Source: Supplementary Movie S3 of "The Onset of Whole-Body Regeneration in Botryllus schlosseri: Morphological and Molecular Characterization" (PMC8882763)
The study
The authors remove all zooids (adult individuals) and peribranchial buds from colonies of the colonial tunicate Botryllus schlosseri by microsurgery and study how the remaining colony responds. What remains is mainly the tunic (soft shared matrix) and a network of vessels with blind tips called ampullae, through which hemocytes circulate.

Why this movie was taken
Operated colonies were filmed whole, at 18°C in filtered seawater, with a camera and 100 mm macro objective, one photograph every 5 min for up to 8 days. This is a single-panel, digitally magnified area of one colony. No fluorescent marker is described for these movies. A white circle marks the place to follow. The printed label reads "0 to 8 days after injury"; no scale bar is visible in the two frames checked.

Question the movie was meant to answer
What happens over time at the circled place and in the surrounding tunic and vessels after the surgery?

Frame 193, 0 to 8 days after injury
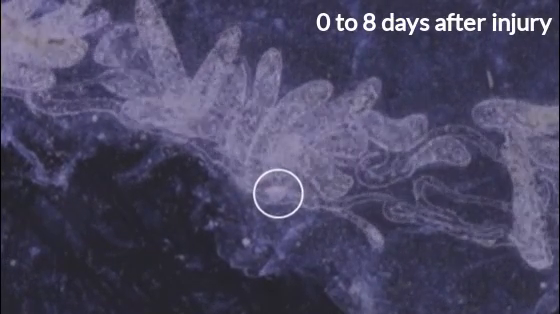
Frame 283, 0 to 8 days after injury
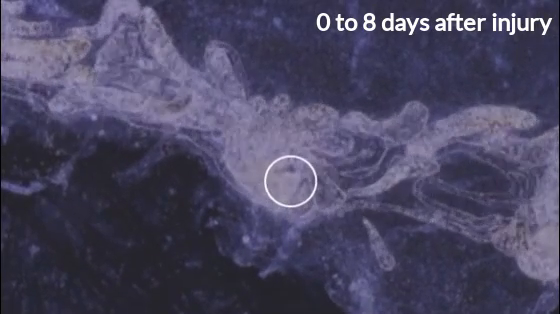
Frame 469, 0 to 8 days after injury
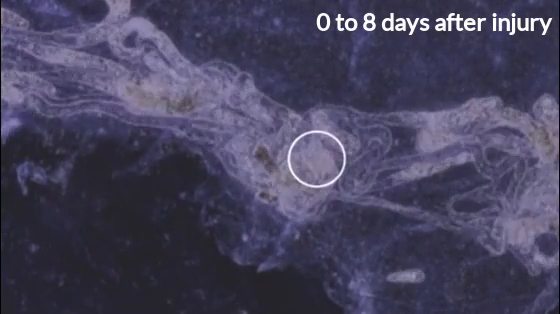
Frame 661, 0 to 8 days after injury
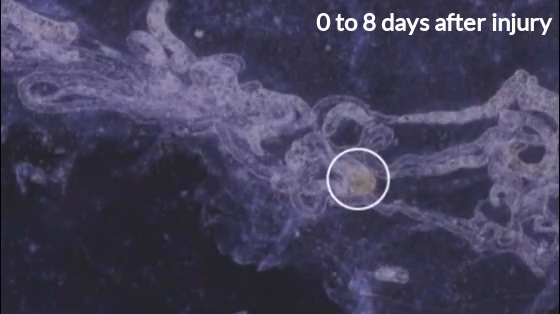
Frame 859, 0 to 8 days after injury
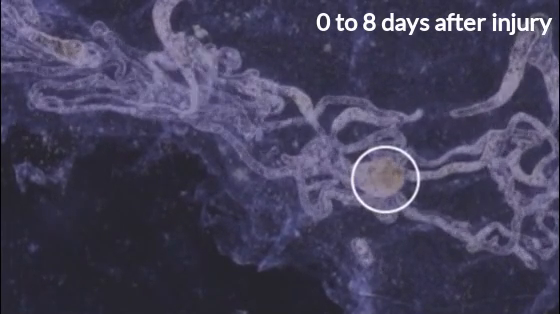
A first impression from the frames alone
A severed ampulla changes shape repeatedly while cut off, with no visible decay. Seen: after separating, the piece is tapered, then hooked, then a straight rod, then a shorter, plumper body at a new angle. Its brightness does not visibly fall. Known (cited in my summary): isolated vasculature fragments of this species are reported to die. Inference: a sealed epithelial sac with trapped hemocytes may stay alive and contractile for a large part of the movie without perfusion.

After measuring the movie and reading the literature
Cut-off vessel tip travels back to the network
In one operated sea-squirt colony, a blind vessel tip that broke away from the blood-vessel network kept its form for about two days or more, turned, moved back through the jelly-like tunic and met the vessels again, apparently merging with them.

First, what is missing. No movie here carries a viability stain, lumen dye or wall label, so life and true fusion are inferred. Every positive case comes from one colony. The source supplements and all figures but Figure 2 remained unopened when the calls ran out.

When all zooids are cut out, the vessel network draws together. On the wound side of the circled regenerate, one ampulla stretches out on a thinning tail and by frames 256-276 is visibly separate. The first reader noted that it changes shape without decaying, and that holds: tapered sac, hook, rod, plump oval. Length falls from 65 to 30 px and the axis turns from about 28 to 93 degrees and back. Brightness rises from 40 to 61, then slips to 51.

The reader stopped too early. The piece reverses and heads back, moving 48 px sideways and 51 px up between frames 436 and 941, while debris beside it shifts about 4 px to frame 851 (later registration failed). It meets the network at about 956-986, sits there as a bright lobe, clears, and then looks like an ordinary blind lobe continuous with the vessels. The clearing lobe ends darker than a neighbouring vessel, so mixing of contents is not shown.

Video2, a wider film of the same colony, shows this event and three more free pieces at two sites. One drifts off, shortens, returns and merges. Two others touch end to end; one then appears to join the network, while the other shows a gap again. Clear return with apparent merging is thus 2 of 4 pieces. At least one separated bit stayed where it was, and a small rod of unknown origin shrank in place, so return is not universal. I saw no clear case in the viewed areas of Video4 and Video5.

The strongest rival is an unseen thread: the main piece re-enters close to where it left, apparently stalk end first. Overlap without fusion is also open. Passive carriage of a dead piece is unlikely. The word contractile is not supported, since pulsation is not resolved.

The nearest paper I opened is the source itself: zooid left-overs move to vessels and fuse. Fusion of attached stumps and ampullae is established. What may be new is that a detached ampulla survives and comes back. Severing labelled ampullae and following injected lumen dye in several colonies would decide it.

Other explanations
1) A hidden thread or collapsed vessel still joins it, and the return is retraction along it. FOR: it re-enters near where it left (about x 358, y 218 at frame 266; about x 350, y 215 at 966), and the old stalk end seems to lead; the second piece also returns towards its side of origin. AGAINST: no strand is visible; it turned through more than 60 deg; two pieces met each other before the network. About 0.25; not excluded.
2) Dead piece carried by tunic movement. AGAINST: net movement about 70 px against about 4 px for adjacent debris to frame 851 (later unreliable), and later normal-looking lobe. About 0.05.
3) Alive, but overlapped or engulfed, not fused. FOR: single focal plane; lobe brightness does not settle at that of the neighbouring vessel. AGAINST: a continuous outline forms. About 0.25.
4) A zooid or bud left-over like the circled one. AGAINST: it is seen attached as an ampulla (frames 196-241). Under 0.03.
5) The network reached out to it. It can contribute near contact, but the piece itself moved relative to debris.
Rivals 1 and 3 can overlap with survival.

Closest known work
Nearest opened: PMC8882763 (source). Same: small tissue pieces in the tunic move to vessels and fuse. Differs: theirs are zooid or bud left-overs; this piece is vascular and first seen attached.
PMC4173039 (opened by keyword): regenerating vessel stumps contact and fuse. Differs: stumps belong to the network.
PMC3988187 (opened by keyword): ampullae of two colonies fuse and remodel into vessels. Differs: both partners attached.
PMC9720745 (opened by keyword): nothing on severed ampullae in the passages returned.
PMC8675491, PMC7477574, PMC2576188 (not opened, abstracts only): botryllid whole-body regeneration, the last two from small vessel fragments, a lead that vessel fragments can survive in relatives.
Left as new: survival and return of a detached ampulla. Five searches found no report, but older literature outside PubMed Central was not searched.

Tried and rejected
Red-channel Otsu segmentation merged the piece with wound debris at 641-866 and was discarded; a rewrite failed; red minus 0.45 blue separated it until 941. Debris registration after 851 was not used. Two Video5 candidates were rejected: the rounded body at top right keeps a vessel along its side, and the ring at the bottom is not clearly free. An edge object in Video2 present from the start was never seen attached and is not counted. Views of Figure 8, Video6 and Video8 were refused at the call limit.

